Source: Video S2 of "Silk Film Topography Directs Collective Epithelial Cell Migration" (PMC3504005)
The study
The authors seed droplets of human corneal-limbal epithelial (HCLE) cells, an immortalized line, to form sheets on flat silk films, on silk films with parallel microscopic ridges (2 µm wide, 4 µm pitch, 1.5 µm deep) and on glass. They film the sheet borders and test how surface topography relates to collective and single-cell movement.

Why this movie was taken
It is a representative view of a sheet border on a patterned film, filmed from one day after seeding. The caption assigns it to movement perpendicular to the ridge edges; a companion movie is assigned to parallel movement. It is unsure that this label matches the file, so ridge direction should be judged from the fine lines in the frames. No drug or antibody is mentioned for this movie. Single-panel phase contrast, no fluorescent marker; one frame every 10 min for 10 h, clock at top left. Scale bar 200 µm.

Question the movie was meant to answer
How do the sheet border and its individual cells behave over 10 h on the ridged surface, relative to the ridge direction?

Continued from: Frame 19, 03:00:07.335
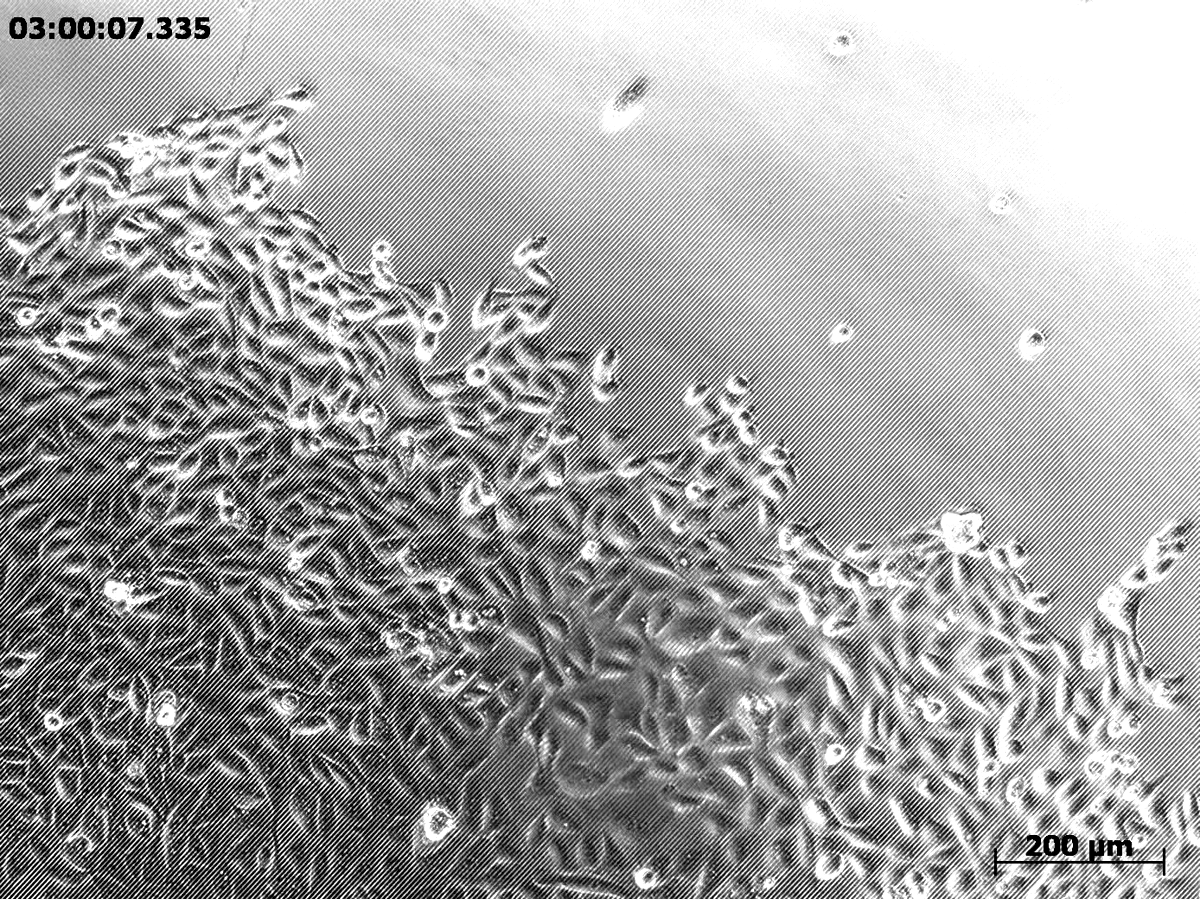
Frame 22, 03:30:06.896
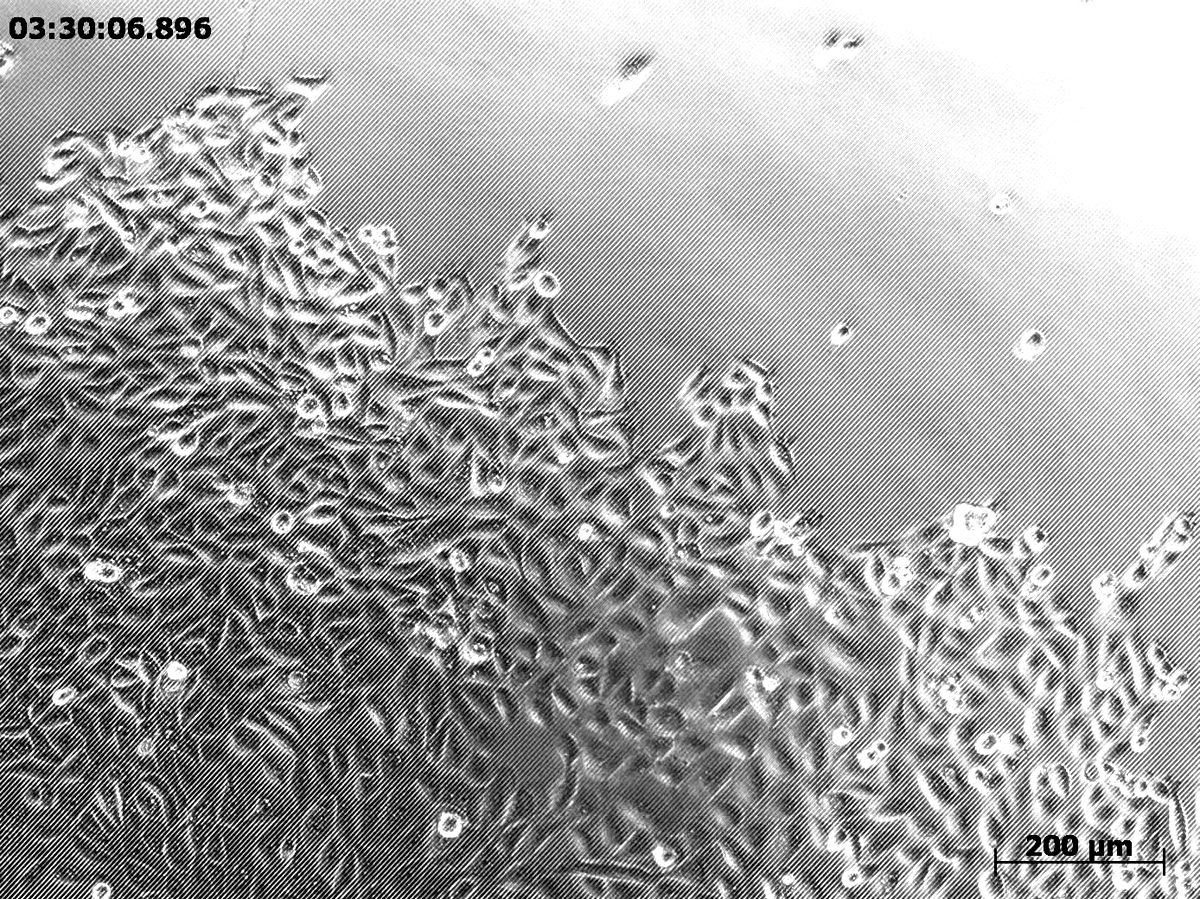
The sheet is repairing its ragged border, with cells linking up sideways as well as crawling outward. The almost isolated compact cell of the middle cluster stays short until 03:10, then lengthens as followers reach it, and by 03:30 a continuous concave edge joins it to that cluster. Its separation was therefore temporary; renewed spreading and re-formed junctions probably reconnected it. The recess above the middle cluster is also narrowing as cells extend from both flanks. The middle and split-tip clusters gain roughly 30-35 µm, the uppermost tip about 20-25 µm, mainly near the ridge direction.

Behind the recess, spindle-shaped cells now stretch obliquely across the ridges. Pull toward the border or local crowding could align them, so ridges do not set every cell's axis.

One of the round cells flanking the recess became a pair by 03:20, supporting mitosis; the other stays round. A cell beside the middle tip and several interior cells have newly rounded, probably entering division. Far from the sheet, an isolated film cell that was round at 03:00 shows two bodies by 03:20-03:30, so a cell without neighbours probably divides too.

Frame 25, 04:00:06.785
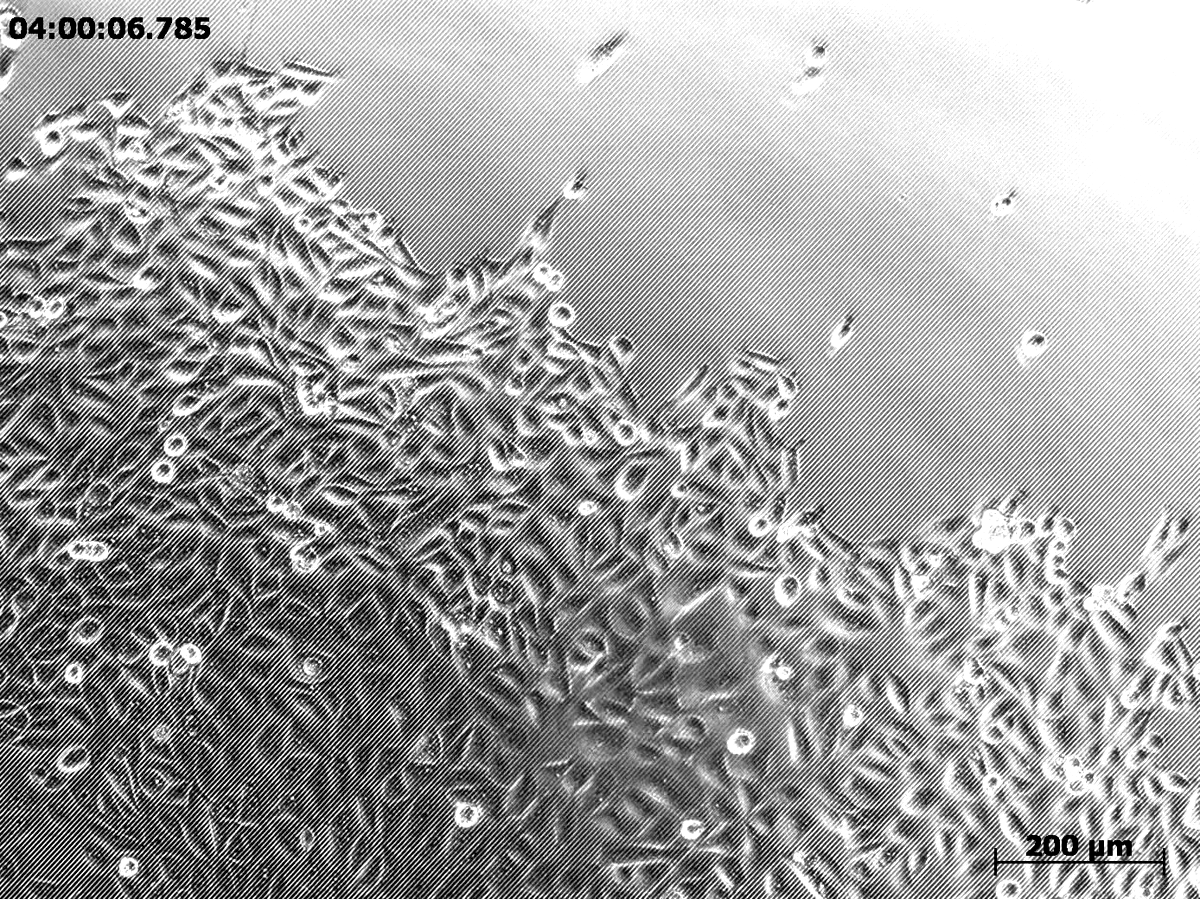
The middle cluster is now sending out a narrow column of cells, while the cleft behind it closes. Its leading cell gains about 50 µm, faster than before and close to the ridge direction, with a stretched follower in single file. A tiny speck on the film barely moves, so the leader is probably crawling hard and pulling its follower through junctions. The uppermost tip gains only about 15-20 µm.

Between these clusters, the rounded edge cells are absorbed within ten minutes and spindle-shaped cells line up along a straighter border, crossing the ridges. Tension along the free edge probably aligns them, again overriding any guidance. The interior gap nearest the bottom also narrows.

The round cell beside the middle tip becomes a pair by 04:00, supporting mitosis, and a neighbour rounds. One interior cell divides by 03:50 and its daughters start flattening. Two adjacent interior cells round one after the other; they are too far apart at first to be sisters just separating.

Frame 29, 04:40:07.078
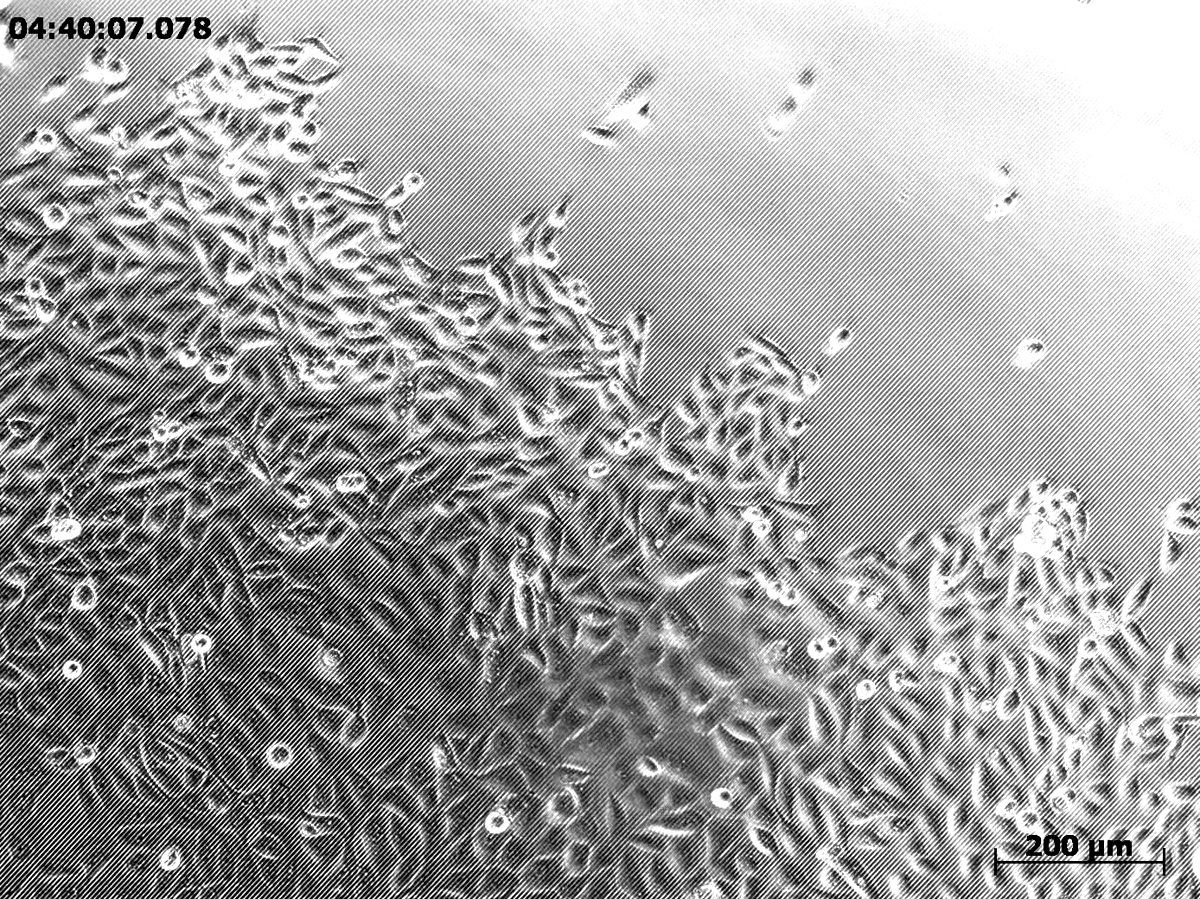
The middle cluster is now shedding single cells. Its leader separates by 04:10 and covers roughly 50 µm per 10 minutes; the former follower takes the tip, stretches, breaks away by 04:30 and also moves off fast. Probably their pull exceeds what the last cell-cell junction holds. Both move roughly along the ridges, somewhat steeply. That is a sign that lone cells are guided, although free space lies the same way. Of the other isolated bodies on the film, the pair farther along shifts back toward the sheet near the ridge axis, where free space cannot be the reason; the lower ones stay put. The cluster's own tip falls back slightly while cells fill in behind it.

The straight border that crossed the ridges also yields: its spindle-shaped cells shorten by 04:30, and a round cell ends on a new stalk about 50 µm outward.

The two adjacent round interior cells form a group of about four by 04:20, so both probably divided. Another rounds at 04:10 and is a pair by 04:40.

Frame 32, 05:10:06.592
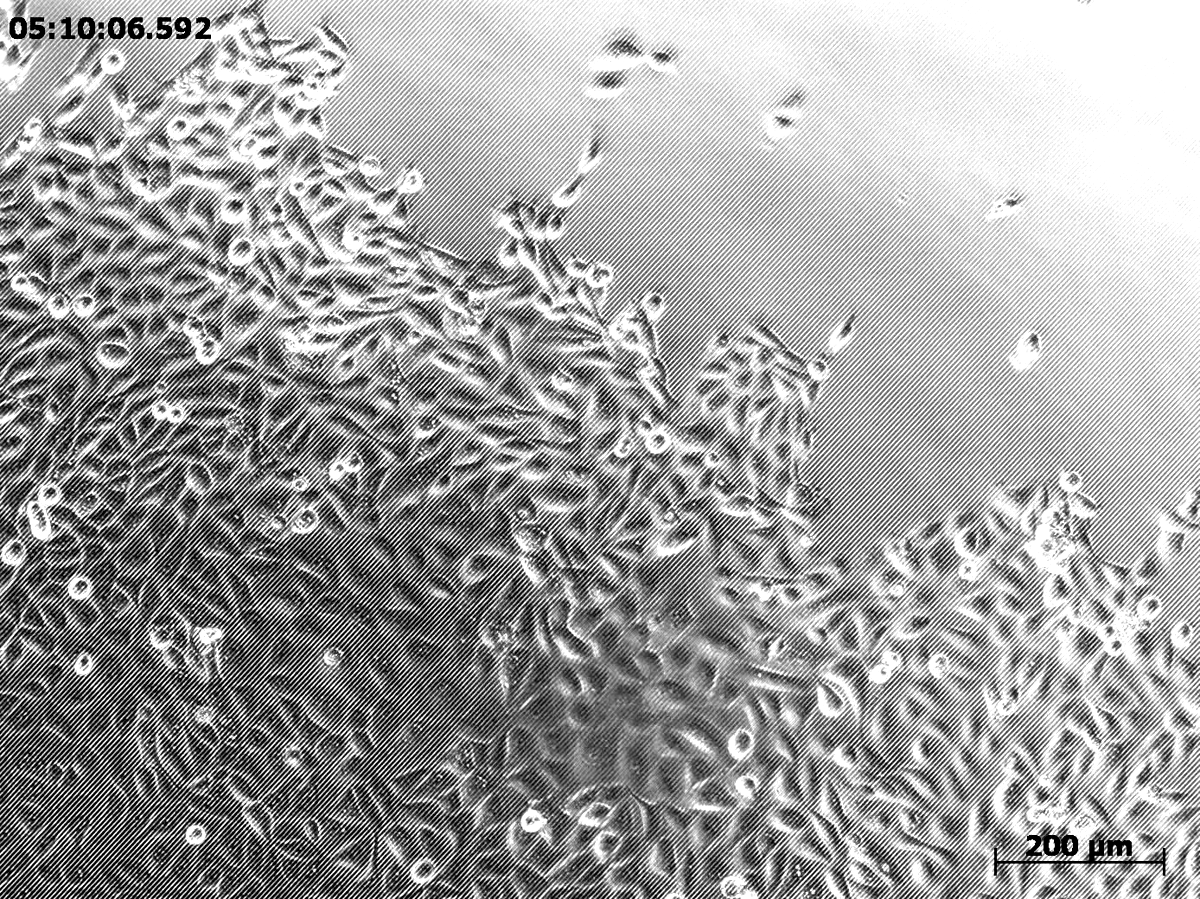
The middle cluster keeps shedding cells, now as a chain rather than one at a time. Its new tip cell stretches by 04:50 and is clear of the cluster by 05:00, with another elongated cell trailing it at 05:10. The leader ends roughly 80-100 µm outward, somewhat steeper than the ridges, while the cluster's main edge gains only about 10-20 µm. Strong crawling probably strains the last junctions, so guidance looks like a bias, not a track.

The lower objects on bare film change from rounded to spindle-shaped near the ridge direction, so they are probably single cells too.

Between the uppermost and middle clusters, edge cells again draw into a long, taut strip across the ridges, suggesting renewed tension. Interior cells on the left have slowed, drifting only about 10-15 µm, mainly upward, while those nearer the scale bar still move more than 20 µm diagonally outward.

Two interior cells become pairs by 04:50 and 05:00, fitting division. The tip cell next to the middle cluster rounds by 05:00, possibly entering mitosis.

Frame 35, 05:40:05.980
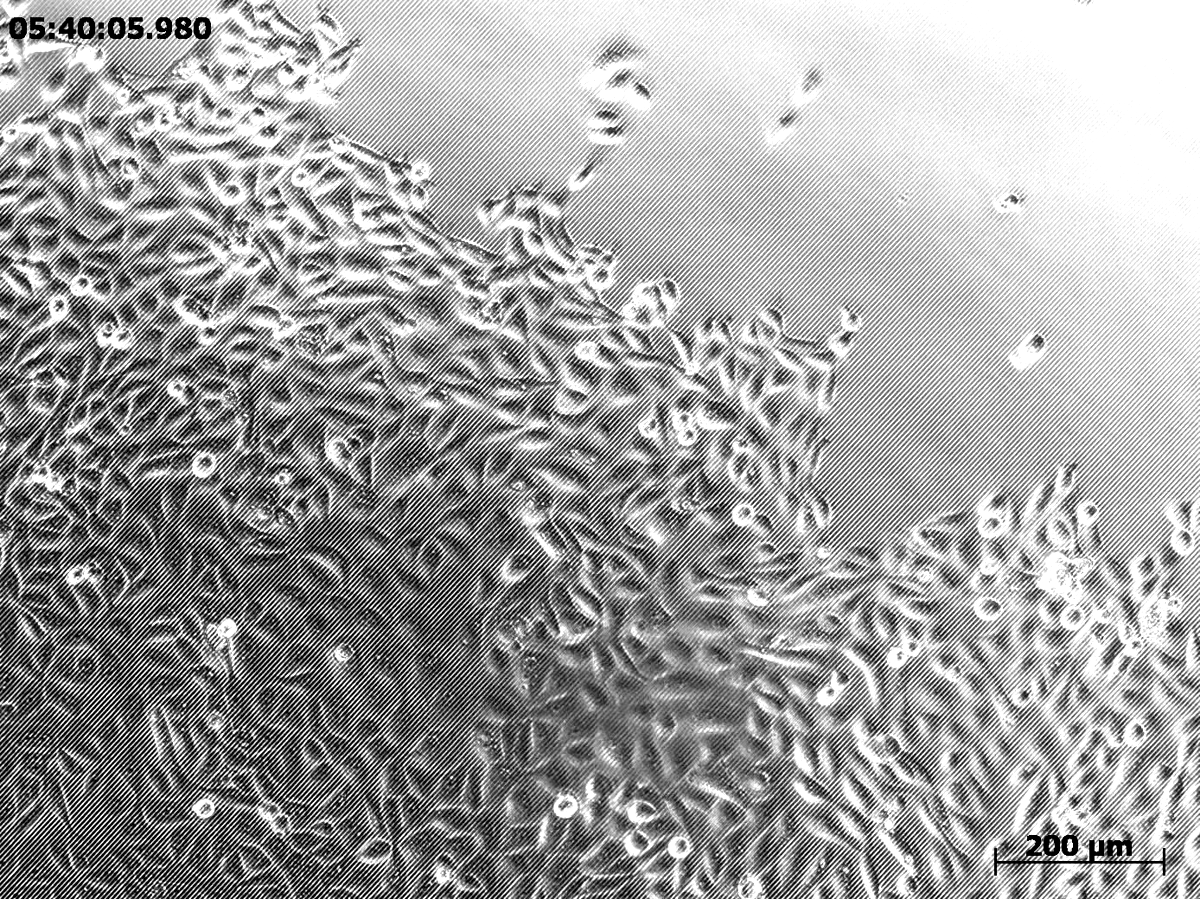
The sheet is now evening out parts of its border, as cells fill recesses while the lone leaders slow. The notch between the two clusters beyond the middle one largely closes, leaving a nearly continuous edge. A spindle-shaped cell beyond the farther cluster shortens and rounds by 05:30, and the followers reach it, probably restoring contact. The middle cluster's two-cell chain moves about 30 µm outward, mostly by 05:30; its leader then slows beside cells already on the film. Farther out, the two cells of an isolated pair draw apart along a line close to the ridge direction, which fits a guidance bias on free cells.

Behind the deep recess, many elongated cells still cross the ridges, and the taut strip near the uppermost cluster persists, so tension or crowding probably dominates there.

Division continues: one round interior cell becomes a pair by 05:20 and flattens by 05:30. A teardrop-shaped neighbour rounds by 05:20 and becomes a pair by 05:40. The rounded tip cell beside the middle cluster also now resembles a pair, favouring mitosis.

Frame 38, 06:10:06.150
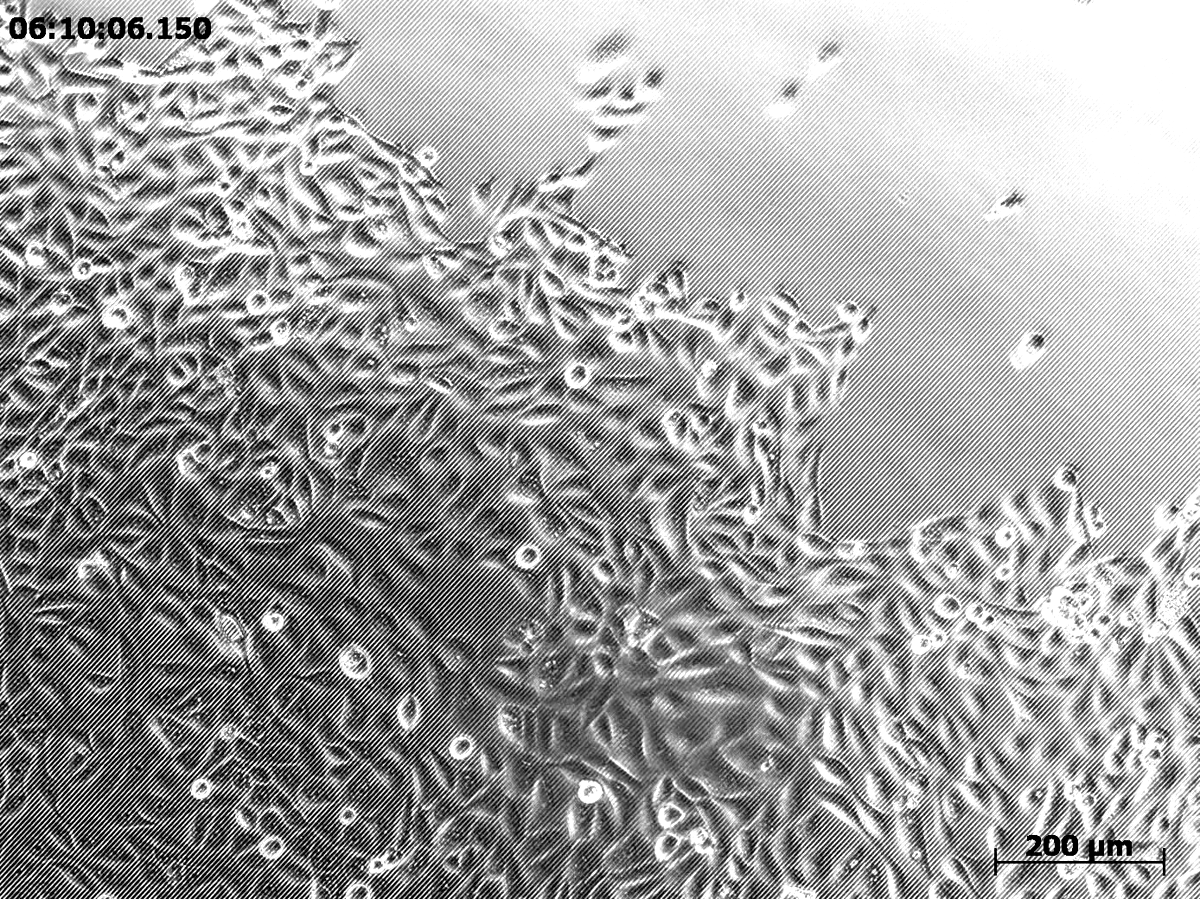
The middle cluster is reconnecting with the cells it had shed, so their separation was temporary, as in the earlier repair. Its border cells reach outward by 06:00, and by 06:10 a nearly unbroken chain links them to the group on the film. Crawling followers probably close the gap and re-form junctions; phase contrast cannot confirm adhesion. The chain runs roughly along the ridges, and a rounded lone cell on the film becomes a spindle close to that direction by 05:50, which supports a guidance bias on free cells.

Elsewhere the advance is local. The front between the middle cluster and the deep recess gains about 20-30 µm, whereas the cluster on the far side of that recess stalls and the recess keeps a smooth concave edge. The strip below the uppermost cluster also stays taut across the ridges, consistent with edge tension outweighing any guidance.

Division continues: the round cell left of the recess is a pair by 05:50, while an earlier interior pair has lost its round outlines. Two oval interior cells round by 05:50 and 06:00, probably entering mitosis.

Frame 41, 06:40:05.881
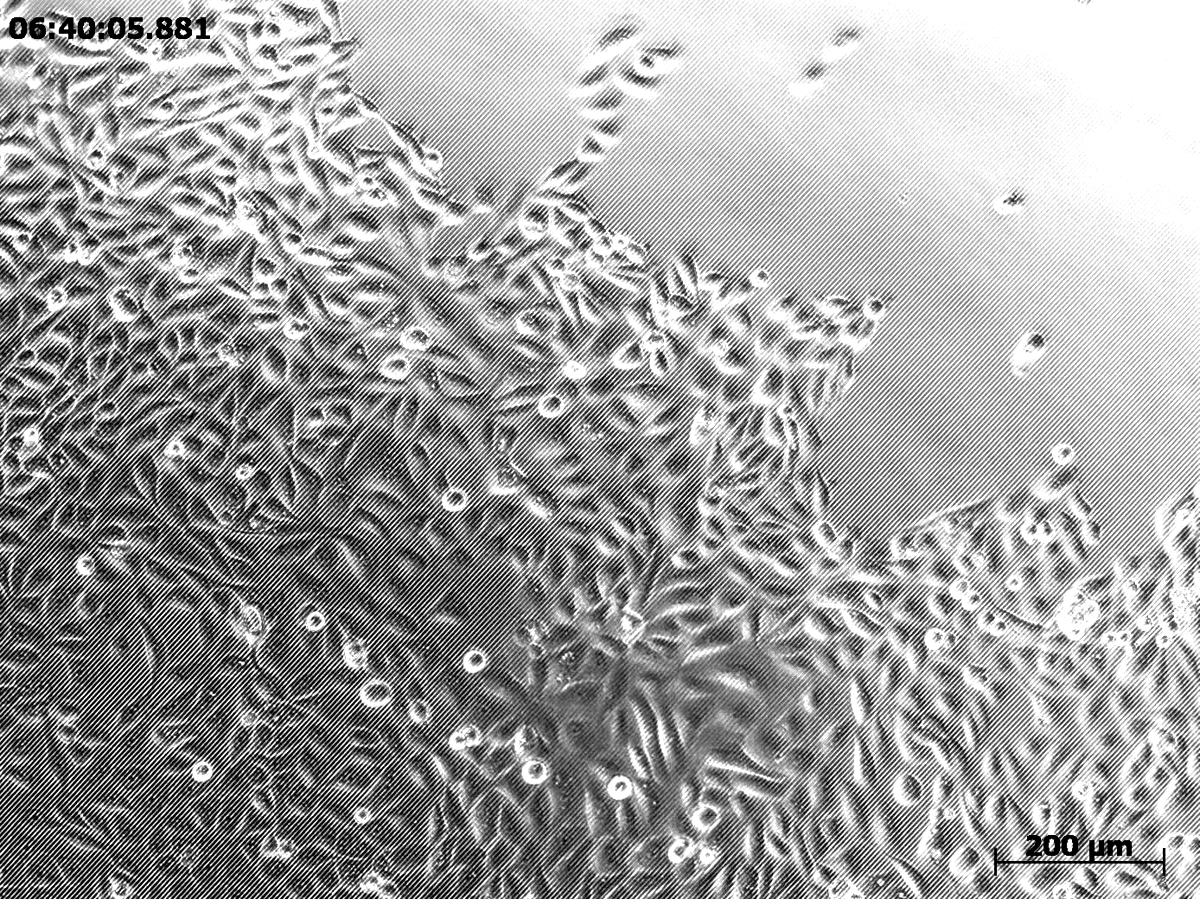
The sheet is rearranging its interior while its border keeps advancing in stretches. Behind the deep recess, broad, flat cells around a bright clump give way by 06:30 to narrower spindles fanned around it; many cross the ridges. Neighbours moving into this sparse patch, or tension converging on the clump, could reshape them. Either way, ridges do not dictate axes inside the sheet.

The front above the deep recess and the strip below the uppermost cluster each gain about 20-25 µm. The middle cluster's reconnected chain holds and looks thicker as cells fill its neck. Its outer group and the two-cell group farther out each move about 25-30 µm, roughly along the ridges, while the smallest speck stays put, so free or loosely connected cells still show the bias. The uppermost tip hardly moves. The leading cell of the cluster beyond the recess is round by 06:30, leaving crawling or mitosis open.

In the interior, one round cell is a pair by 06:30 and has lost that outline by 06:40, a fast respreading after cytokinesis. An oval neighbour rounds by 06:20 and pairs by 06:30; a teardrop-shaped cell rounds by 06:30, possibly entering mitosis.

